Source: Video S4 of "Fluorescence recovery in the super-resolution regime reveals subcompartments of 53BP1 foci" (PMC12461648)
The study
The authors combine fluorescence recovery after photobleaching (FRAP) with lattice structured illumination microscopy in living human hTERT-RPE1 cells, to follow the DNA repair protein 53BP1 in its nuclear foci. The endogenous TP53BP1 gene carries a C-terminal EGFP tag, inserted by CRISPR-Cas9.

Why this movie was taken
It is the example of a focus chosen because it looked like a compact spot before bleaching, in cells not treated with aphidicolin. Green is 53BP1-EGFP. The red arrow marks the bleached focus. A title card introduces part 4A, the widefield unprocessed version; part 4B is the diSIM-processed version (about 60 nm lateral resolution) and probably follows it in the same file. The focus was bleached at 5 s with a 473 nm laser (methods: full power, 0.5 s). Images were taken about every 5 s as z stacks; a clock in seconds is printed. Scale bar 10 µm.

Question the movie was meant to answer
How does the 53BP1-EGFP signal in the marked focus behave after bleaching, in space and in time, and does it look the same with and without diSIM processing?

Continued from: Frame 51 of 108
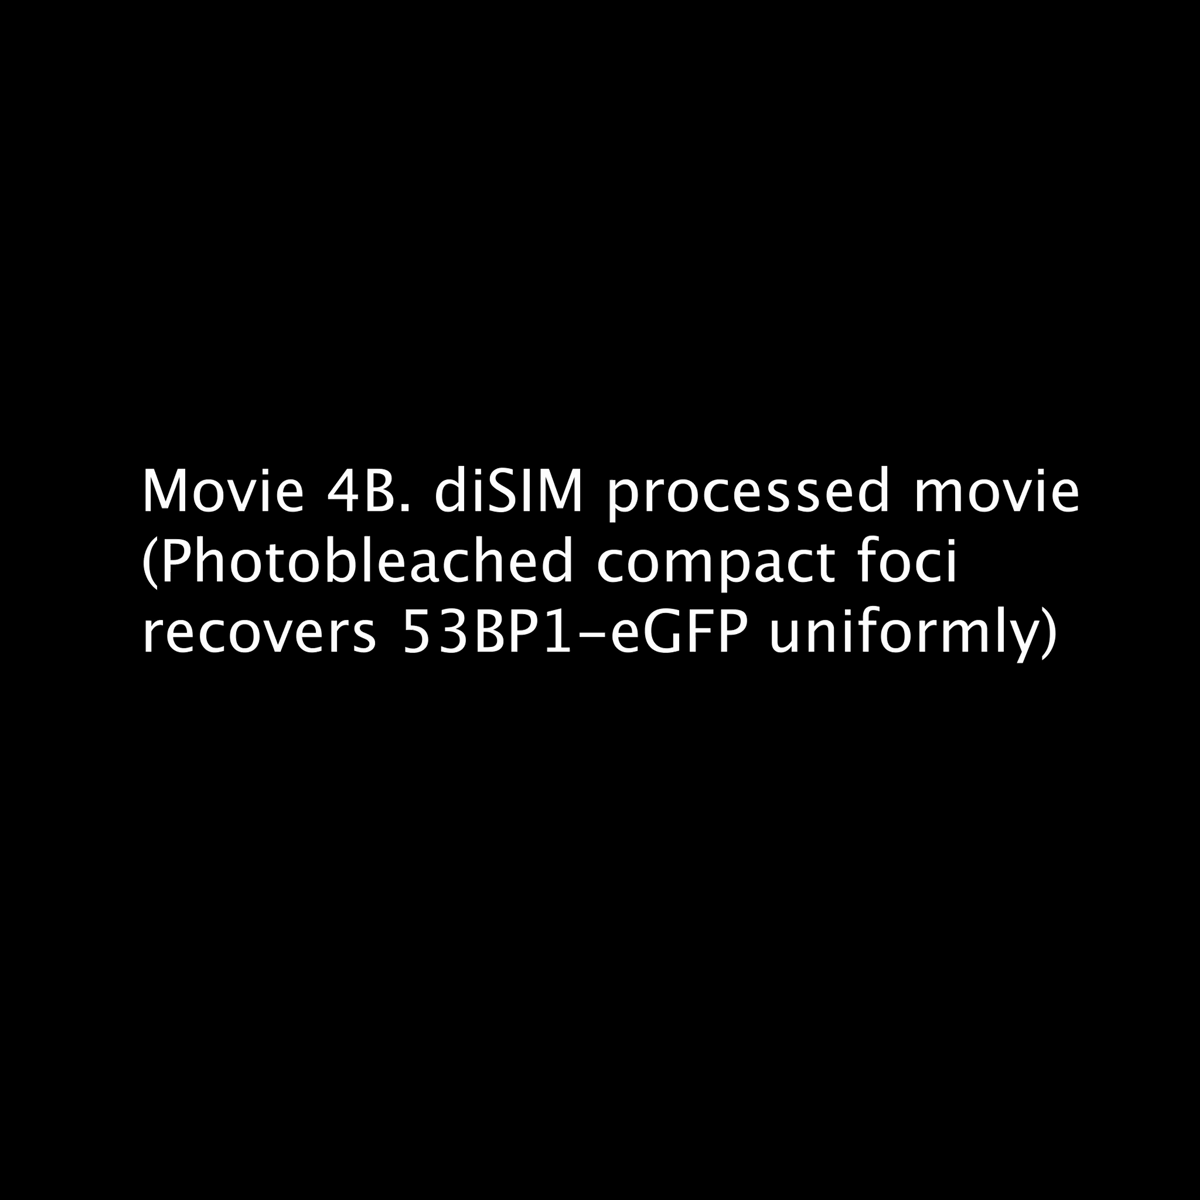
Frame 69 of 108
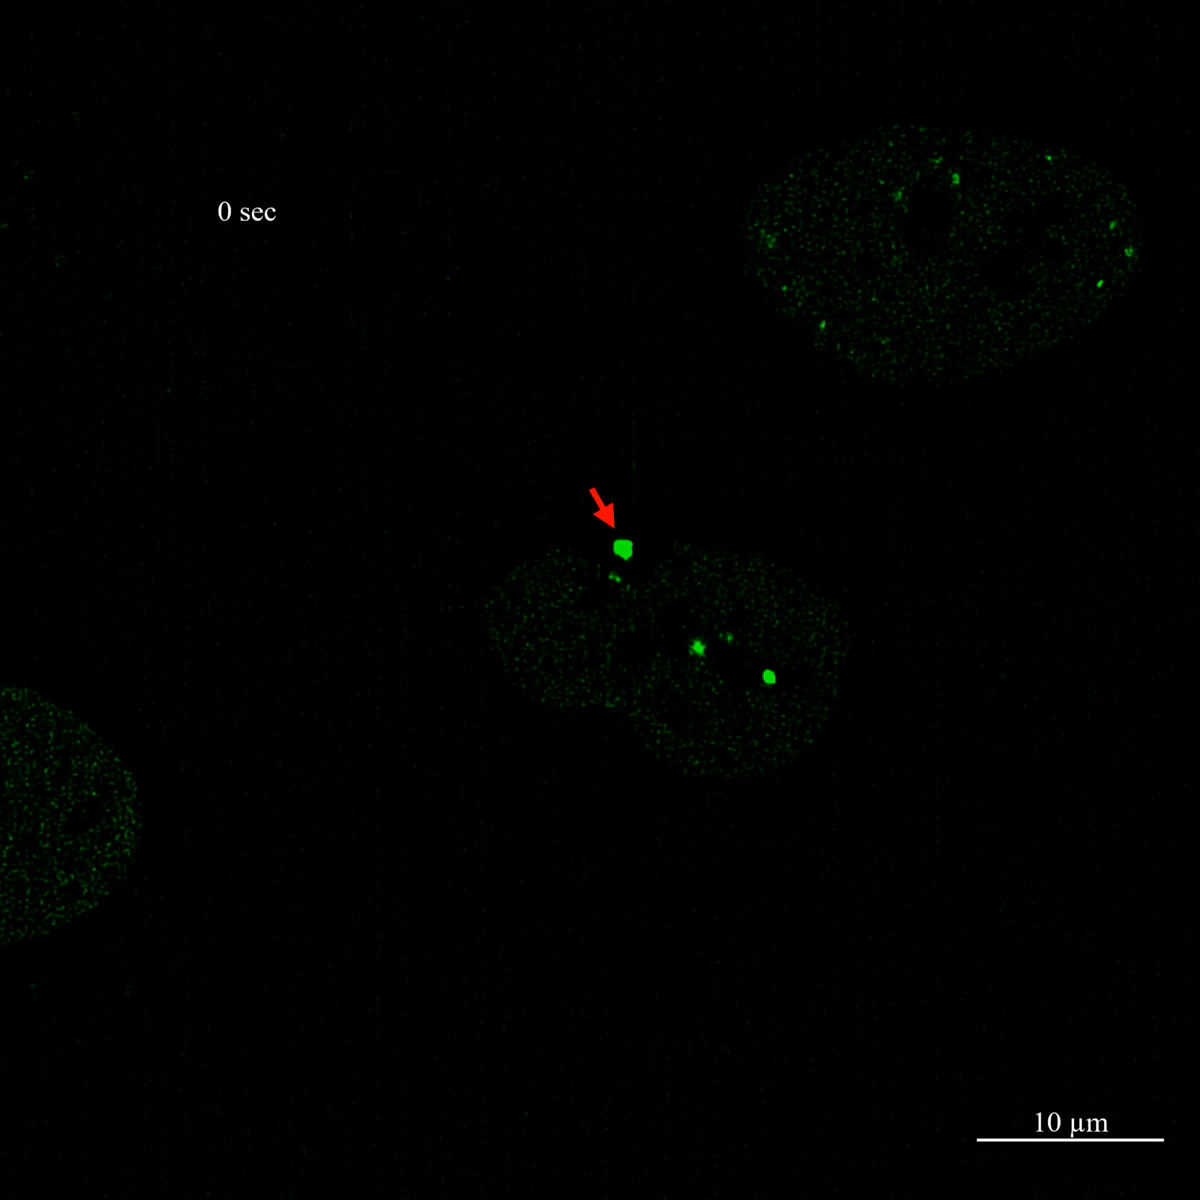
Before the bleach, 53BP1 fills the marked chromatin domain as one compact body even at diSIM resolution, with no gaps or separate nanodomains visible. The clock is back at 0 s, so this is the same steady state as in the widefield series, not a later one. The focus measures about 1 µm, slightly smaller than in widefield, with a blunt, angular outline. Dense packing of 53BP1 on modified nucleosomes would explain this, but the flat, saturated signal could hide internal differences.

A small, weaker 53BP1 cluster lies about 1.6 µm inward from the focus; in widefield it was only a shoulder at first, and a faint spot once the focus had been bleached. It could be a separate lesion or an outlying part of the same damaged domain. Of the two larger unbleached foci, one is irregular and the other compact, so 53BP1 organisation differs even within one nucleus. The fine nucleoplasmic speckle and the dark surround of the focus may partly be reconstruction effects, so I would not read them as 53BP1 clusters or depletion.

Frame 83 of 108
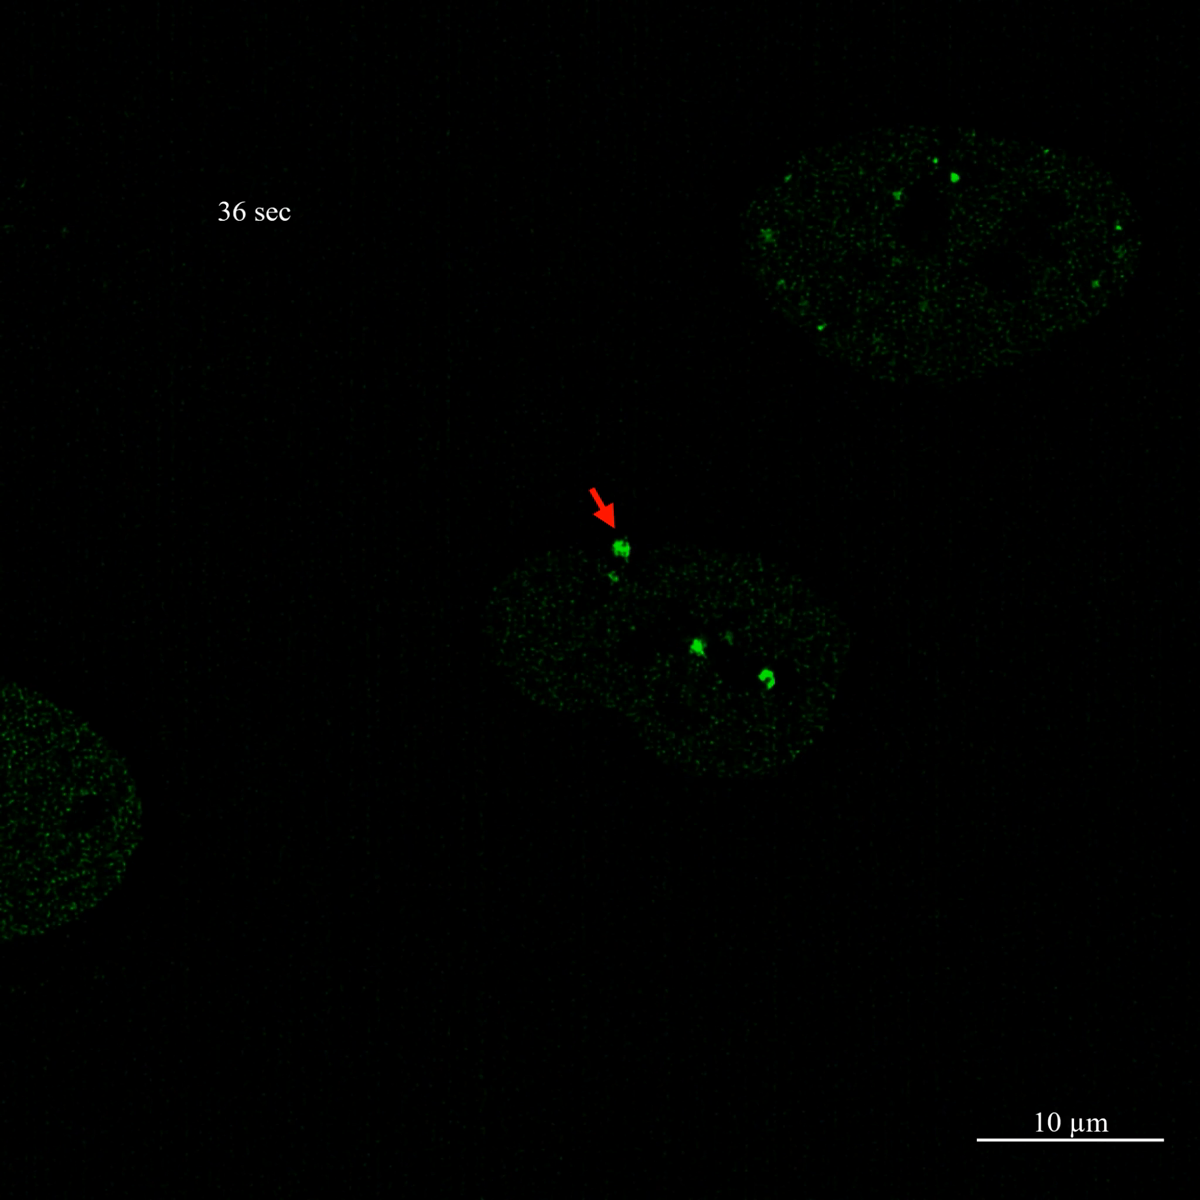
The bleached focus is refilling with fluorescent 53BP1 across most of its width at once, as expected if release of bound, dark molecules limits exchange rather than entry from the rim. At 5 s it is erased; by 10 s faint, separate grains are scattered over much of its footprint, and they brighten and merge through 36 s without a front moving inward or outward. The core stays brighter than the margins, which a uniformly dim, blurred body would also show. The signal is uneven, but the bright and dark grains are only weakly related from one image to the next, which favours reconstruction of weak signal, or fast local fluctuation, over binding sites with fixed slow and fast rates.

The small cluster 1.6 µm away survives the bleach and is spatially distinct. Widefield showed it weak at 5 s and stronger by 20 s, so it may have been partly bleached at the margin of the laser's patch.

The compact unbleached focus changes shape repeatedly: angular at 10 s, notched at 15 s, rounded with a side bud at 20 s, C-shaped at 25 s, wedge-like at 31 s and C-shaped again at 36 s. Its widefield image also shifts, and lengthens at 20 s where the bud appears. Its 53BP1-bearing chromatin is therefore probably moving or flexing, though reconstruction may exaggerate the outlines.

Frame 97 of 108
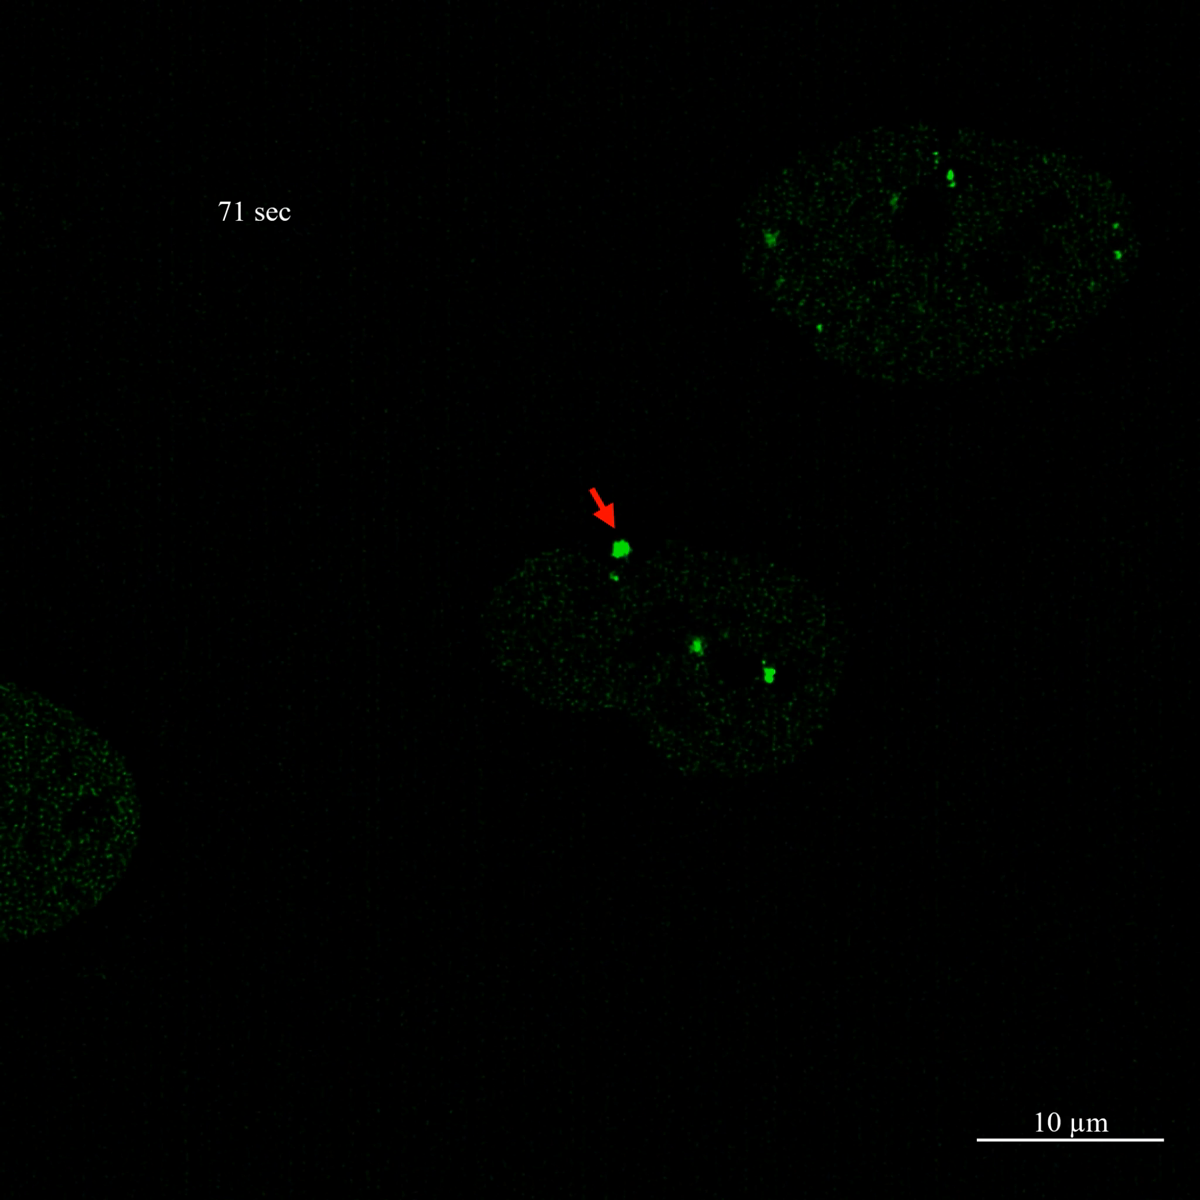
The marked focus is restoring its compact 53BP1 body by filling its existing footprint, with no directional front. The grainy, notched signal at 36 s is still lobed at 51 s, then becomes nearly solid from 56 s and changes little by 71 s. This matches the widefield timing and supports release-limited exchange throughout the domain. The early lobes shift between images, so they probably reflect weak, incomplete refilling rather than lasting subdomains. However, the focus turns solid just as most of it reaches the display maximum, so remaining differences could now be hidden, and the less saturated margin shows only a little over half its starting signal.

The irregular unbleached focus looks smaller and dimmer over the same interval, but in widefield it keeps its brightness, so loss of 53BP1 or ordinary imaging fade is unlikely. All three nuclei dim together in every third diSIM image, so part of this flicker is technical.

The other unbleached focus is C-shaped at 36 s, closed at 41 s, notched at 46 s, lobed at 51 s, elongated at 56 s, and by 66 to 71 s a waisted body with a tiny separate speck. Widefield shows matching shifts and the elongation at 56 s, so chromatin motion probably contributes. The bleached focus shows no comparable splitting.

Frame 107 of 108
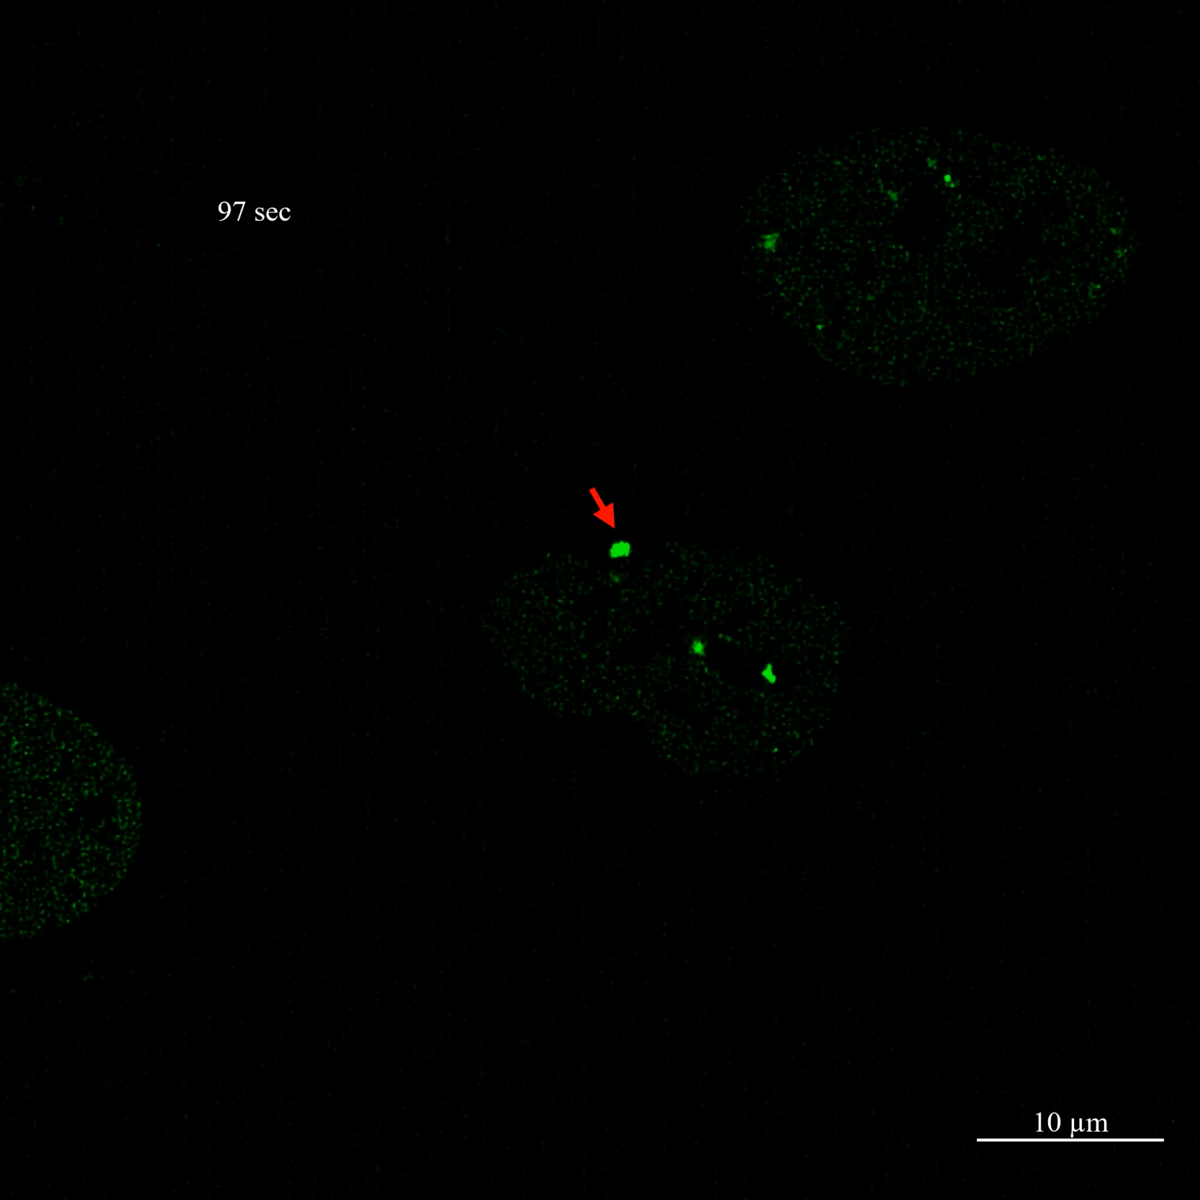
The marked focus has reached a near-plateau: most of its exchangeable 53BP1 has probably turned over, and the platform again holds one compact body. From 71 to 97 s it stays solid, with small changes of outline but no separate domains, filling front or clear broadening. The widefield series showed the same late slowing at constant width. Both versions therefore support release-limited exchange, while diSIM adds that no resolvable sector visibly stays dark. Since most of the focus is clipped both before the bleach and now, a stable fraction or uneven density inside could still be hidden, and a plateau short of the starting level would fit one.

The unbleached focus that was waisted at 71 s is pinched into two lobes at 81 s, crescent-shaped at 87 s, closed at 92 s and wedge-shaped at 97 s. It did not divide, which favours fluctuation from chromatin motion, with some reconstruction noise.

The small inward cluster flickers and is faint by 97 s, yet widefield showed it almost level to the end, so release of its 53BP1 is unlikely. In the neighbouring punctate nucleus, a spot at one end brightens while some at the other end have become faint. A slight tilt or axial shift of that nucleus is likelier than coordinated 53BP1 release.

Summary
53BP1 continually exchanges between a mobile nucleoplasmic pool and foci on chromatin, where, from other work, it reads H2AK15 ubiquitin and H4K20me2 near DNA breaks [PMC7666136]. At 0 s, the target nucleus held a compact focus of about 1 µm at its edge, plus other foci deeper inside. The bleach at 5 s erased the focus, cleared a patch of nucleoplasm about 4 µm long and removed about a sixth of the nucleus's fluorescence. By 10 s free 53BP1 had refilled about two-thirds of that patch, while the focus was only a trace. The focus was distinct by 15 s, climbed with a half-time of about 25 s after the bleach, slowed after 70 s and was level from 92 to 97 s. It then showed at most about two-thirds of its starting brightness, an upper limit because the starting signal was clipped; the lost pool and imaging fade explain only part of the gap. Return to the same place implies that the binding platform persisted while its 53BP1 molecules were replaced. Fast nucleoplasmic refilling and slower focus recovery suggest that release and rebinding, rather than diffusion, set the pace, with molecules probably staying bound for tens of seconds. Classical FRAP cannot tell clustered chromatin binding from a liquid-like condensate [PMC9758202], and a stable fraction cannot be excluded.

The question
The movie answers this partly. In time, both versions agree: loss at 5 s, clear return by 36 s, and a slow approach to a plateau after about 70 s (frames 25, 39 and 47 for widefield; 83, 97 and 107 for diSIM). In space, widefield shows a smooth spot whose width stays at 0.9 to 1.0 µm as it brightens, with no directional front. diSIM shows grainy, notched signal at 36 s and lobes at 51 s before a solid body from 56 s. The grains shift between images, so no sector stays dark, which supports the card's "uniformly". But the body turns solid as its signal reaches the display maximum, and at comparable dim levels its grain is not much smoother than in the paper's amorphous-focus movie, where the focus stays lobed and never turns solid in the later images examined. Saturation and a single focus prevent firm conclusions about uniformity or the recovered fraction.

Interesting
1. One unbleached focus changes shape repeatedly: C-shaped at 25 and 36 s, waisted with a small speck at 71 s, two-lobed at 81 s and wedge-shaped at 97 s. Its 53BP1-bearing chromatin is probably flexing or rotating. Confidence is moderate: widefield shows matching shifts, while the other large focus in this nucleus moves much less, but reconstruction may exaggerate the outlines. Imaging fixed cells identically, and tagging chromatin in live ones, would test this.

2. A small 53BP1 cluster, about 1.6 µm inward from the bleached focus, survives the bleach. It flickers and is faint by 97 s in diSIM but stays almost level in late widefield images, so it probably keeps its 53BP1. It could be a separate lesion or an outlying part of the same damaged domain. I am fairly sure it is spatially distinct, but not of its origin. γH2AX staining with DNA FISH, and tracking whether the two move together, would help.

3. Neighbouring nuclei organise 53BP1 differently: few large foci, many puncta, or mostly diffuse protein with a nucleoplasm nearly twice as bright. The contrast is clear, but a cell-cycle cause is a guess. A PCNA or FUCCI reporter, combined with FRAP in each class, could test whether phase or free-pool size alters exchange.

